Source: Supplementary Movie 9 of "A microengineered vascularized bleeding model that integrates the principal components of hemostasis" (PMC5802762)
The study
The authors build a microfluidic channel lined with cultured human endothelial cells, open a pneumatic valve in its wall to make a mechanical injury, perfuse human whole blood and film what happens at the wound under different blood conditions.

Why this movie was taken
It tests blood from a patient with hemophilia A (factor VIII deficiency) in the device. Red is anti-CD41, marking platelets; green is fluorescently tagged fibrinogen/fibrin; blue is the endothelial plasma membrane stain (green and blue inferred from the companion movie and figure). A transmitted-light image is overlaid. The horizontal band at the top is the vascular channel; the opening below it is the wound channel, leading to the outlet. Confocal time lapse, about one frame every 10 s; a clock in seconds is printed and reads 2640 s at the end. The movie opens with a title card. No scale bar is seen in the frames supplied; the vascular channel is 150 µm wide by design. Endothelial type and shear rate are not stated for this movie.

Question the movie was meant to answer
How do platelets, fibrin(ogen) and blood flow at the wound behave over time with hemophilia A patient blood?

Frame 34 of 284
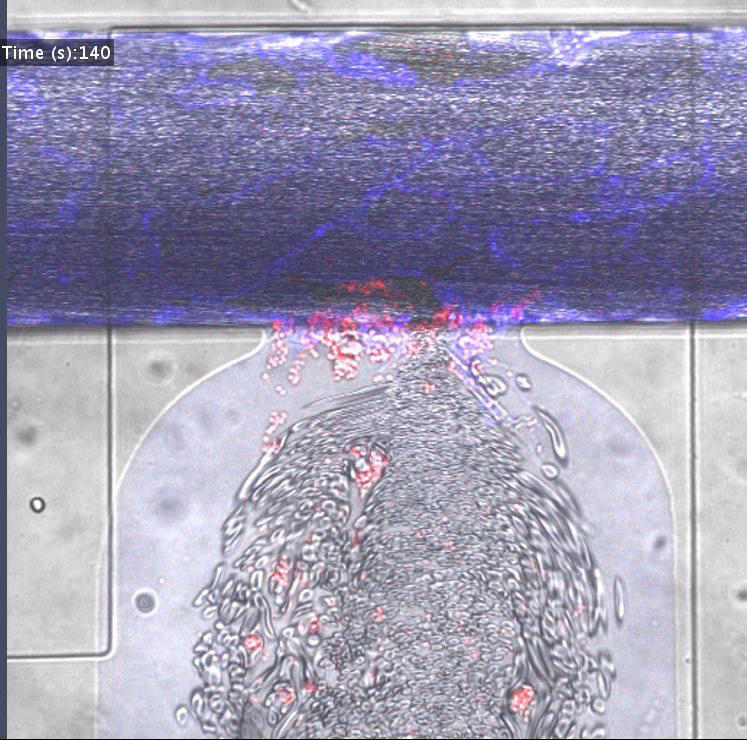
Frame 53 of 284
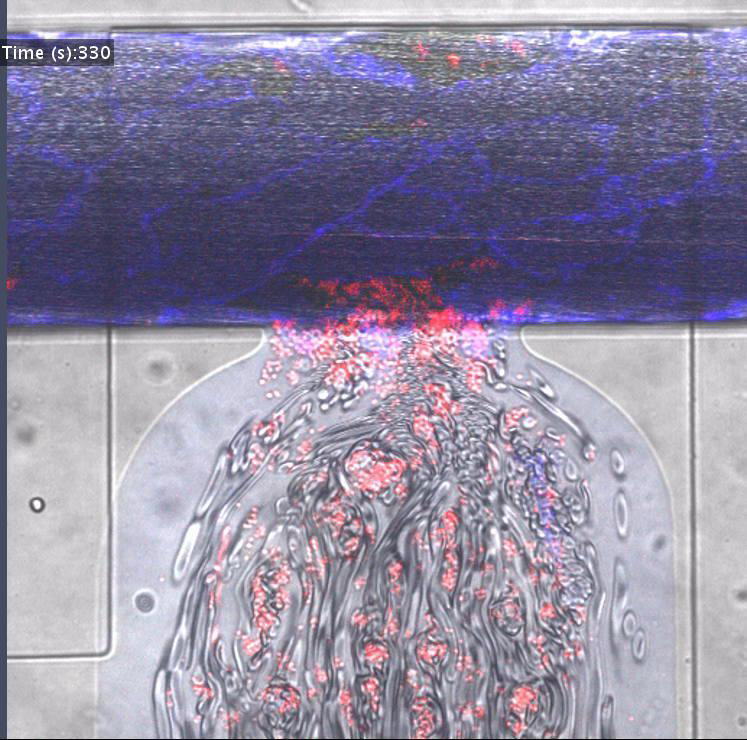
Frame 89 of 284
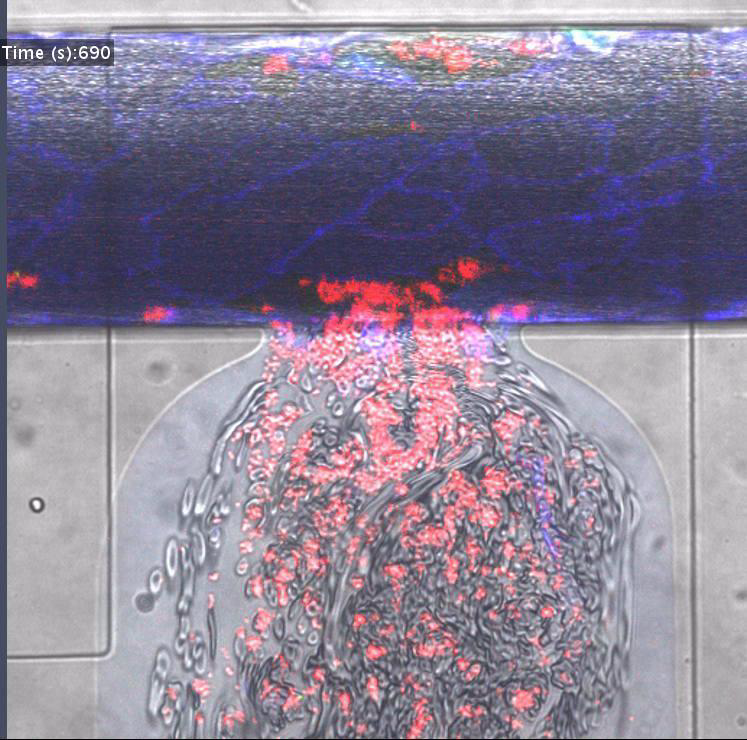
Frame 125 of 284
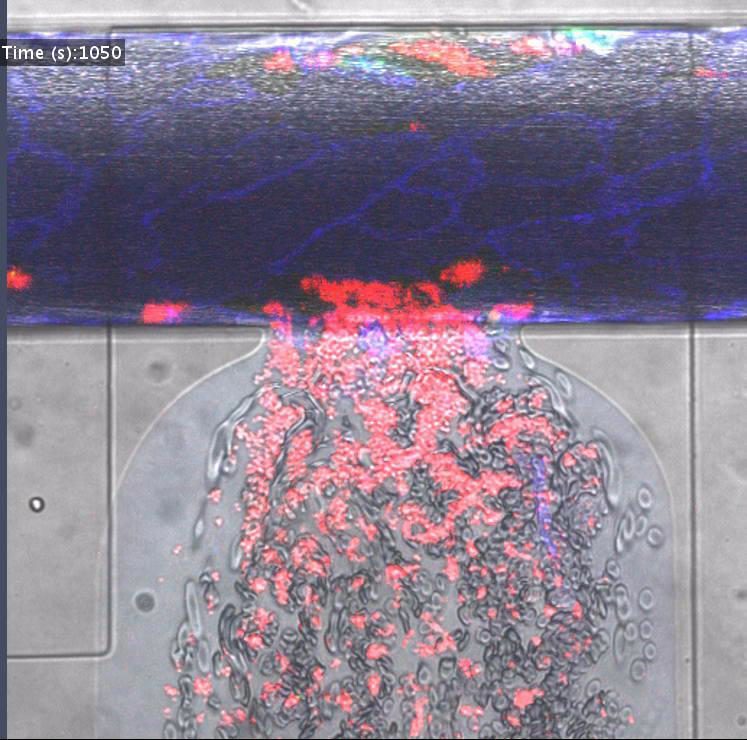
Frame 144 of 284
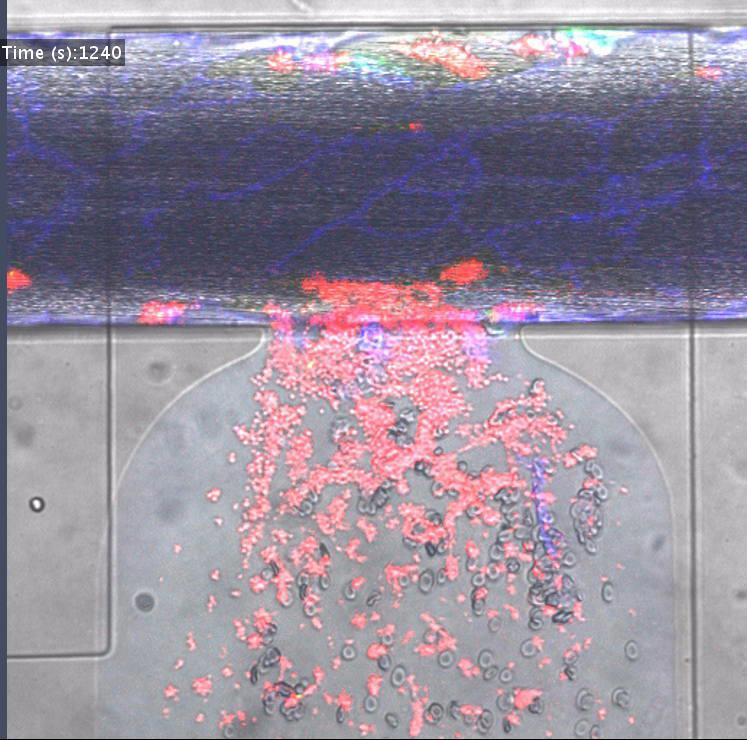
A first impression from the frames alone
The late central leak reopens along the original jet track, through a cap that had looked closed. Frames: the breakthrough jet, and then a narrow cleft of streaking cells (about frames 34-98), leave through one position in the mouth. CD41 platelets fill this track, and it is hard to find from about frames 106-195. Speckled dark interruptions appear in the lumen-side cap at about the same position by frames 203-213, and by frames 227-284 a seam runs from cap to channel with serrated red cells below it. The notes say the cap barely changes and do not link the seam to the first breach. Inference: the first hole may stay a mechanically weak scar because late-arriving platelets there never pack tightly or gain fibrin. If so, where the plug fails late is set in the first two minutes.

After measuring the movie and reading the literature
Hemophilia clot leak narrows, never demonstrably closes
In one film of a model wound perfused with hemophilia A blood, the late leak through the platelet plug sits where a gap was left at the edge of the first jet, and movement there never paused for long, so the film does not show a sealed hole breaking open again along a weak scar.

First, what cannot be shown: leak rate, optical sections, platelet packing and a second patient wound are all missing, so this rests on one wound in one merged, single-plane movie.

The first reader proposed that the first jet leaves a weak scar that closes and later reopens. The position partly holds; reopening and the scar are not supported.

The stage is steady to under a pixel and no frames repeat. The breakthrough jet is about 26 µm wide at the mouth (x=403-455). Platelets fill it from the centre and right, leaving a cleft at its left margin, x=408, beside a blue-stained fragment. Late motion peaks at x=409 in the mouth and 399 in the cap. The seam is thus at the jet's edge, within about 5 µm of the old cleft.

The supposedly closed interval is not closed by motion. Of 13 windows across the mouth, only the seam has no quiet run over 2 frames between frames 106 and 284 (6 at a stricter threshold), and wound-channel motion stays above twice background in 251 of 251 frames. Dark cap speckle is already present at frames 150-190. A sharpness step near frames 242-243 makes the late seam crisper.

Three measurements go against simple continuous flow. The cap window is quiet in most frames by the absolute threshold, though it out-moves its neighbours. In frames 151-195 the adjoining mouth plug moves as much. Seam motion did not drop when outflow was lowest.

Below the mouth the track leaves its original line, from x about 410 to 381 and 377, some 15-17 µm. The shift starts around frame 142, when outflow nearly stops and the lumen brightens. A perfusion disturbance is inferred, not shown. A second leak persists at the right margin.

The seam's CD41 signal ends higher than its neighbours', and fibrin is missing across nearly the whole plug; brightness is not packing, so this weakens the scar idea without disproving it. Some cap speckle may be shadow.

Movie 8 (factor VIII-inhibited) is ambiguous: its central path goes quiet, but late re-bleeding overlaps an early right-hand stream. Healthy Movie 1 stops.

The paper reports that no patient sample achieved hemostasis and blames missing fibrin; leak position is not mapped in what I read. Lumen-connected vaults that narrow with time are known from mouse puncture wounds. What is left is one unreplicated edge leak.

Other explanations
1. True reopening along a weak scar (about 15%).
For: late mouth peak 409 against cleft 408, and the right leak 449 against 459; outflow nearly stops at frames 144-149 and rebuilds; CD41 filled the seam first; in Movie 8 the late right leak overlaps an early stream.
Against: no mouth pause over 20 s (60 s at the stricter threshold); deep axis 15-17 µm away; CD41 ends higher in the seam (81) than in jet interior or left plug (67, 67), though brightness is not packing; green-dominant pixels are near zero across the plug except the right lip (0.12), so lack of fibrin is not special to the scar.

2. Cap seam partly a shadow from cells in another plane (about 20%).
For: transmitted light is a projection; CD41 flicker at x=394-400 is only 0.16 (neighbours 0.06-0.09), matched at x=442 (0.17) and x=370 (0.22); cap is mostly quiet by absolute threshold.
Against: fixed to 1-2 px over hundreds of frames and continuous with serrated cells below the wall. No z-stack.

3. Independent leaks through a porous plug, coincident by chance (about 5% alone; likely contributes).
For: three leak sites; a 26 µm jet leaves much of the mouth as 'first breach'.
Against: stable cap position from frame 147; 1 of 13 windows stands out.

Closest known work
PMC5802762 (opened, source): same continued bleeding, porous plug, missing fibrin; does not track leak position.

PMC8445961 (opened), nearest independent result: mouse jugular puncture thrombi are Swiss-cheese-like, with vaults continuous with the lumen and a central cavity that shrinks (114 to 69 µm). Same idea of an incompletely filled, narrowing hole; differs in fixed tissue, normal clotting, sealing by an extravascular cap, no time-lapse, no hemophilia.

Left as new: in one hemophilia wound, the persistent leak sits at one edge of the first jet while its deeper outlet shifts.

PMC12072639 and PMC13082137: title and opening only, not opened. Searches found no paper mapping late leak position against the first jet; they cover open titles and abstracts only.

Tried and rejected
Drift or duplicated frames as the cause of overlap: rejected. Row serration as a late speed readout: dropped because of the sharpness step near frames 242-243. My first quiet-run threshold came from one very quiet neighbour window; re-run over 13 mouth windows at two thresholds. My first statement that Movie 8 re-bleeds away from any early leak: withdrawn, since its right-hand stream was also active early, and its image contrast changes near frame 145. Positive control: frame difference finds the visible jet and cessation in healthy Movie 1. Local lack of fibrin or CD41 in the scar: not seen.

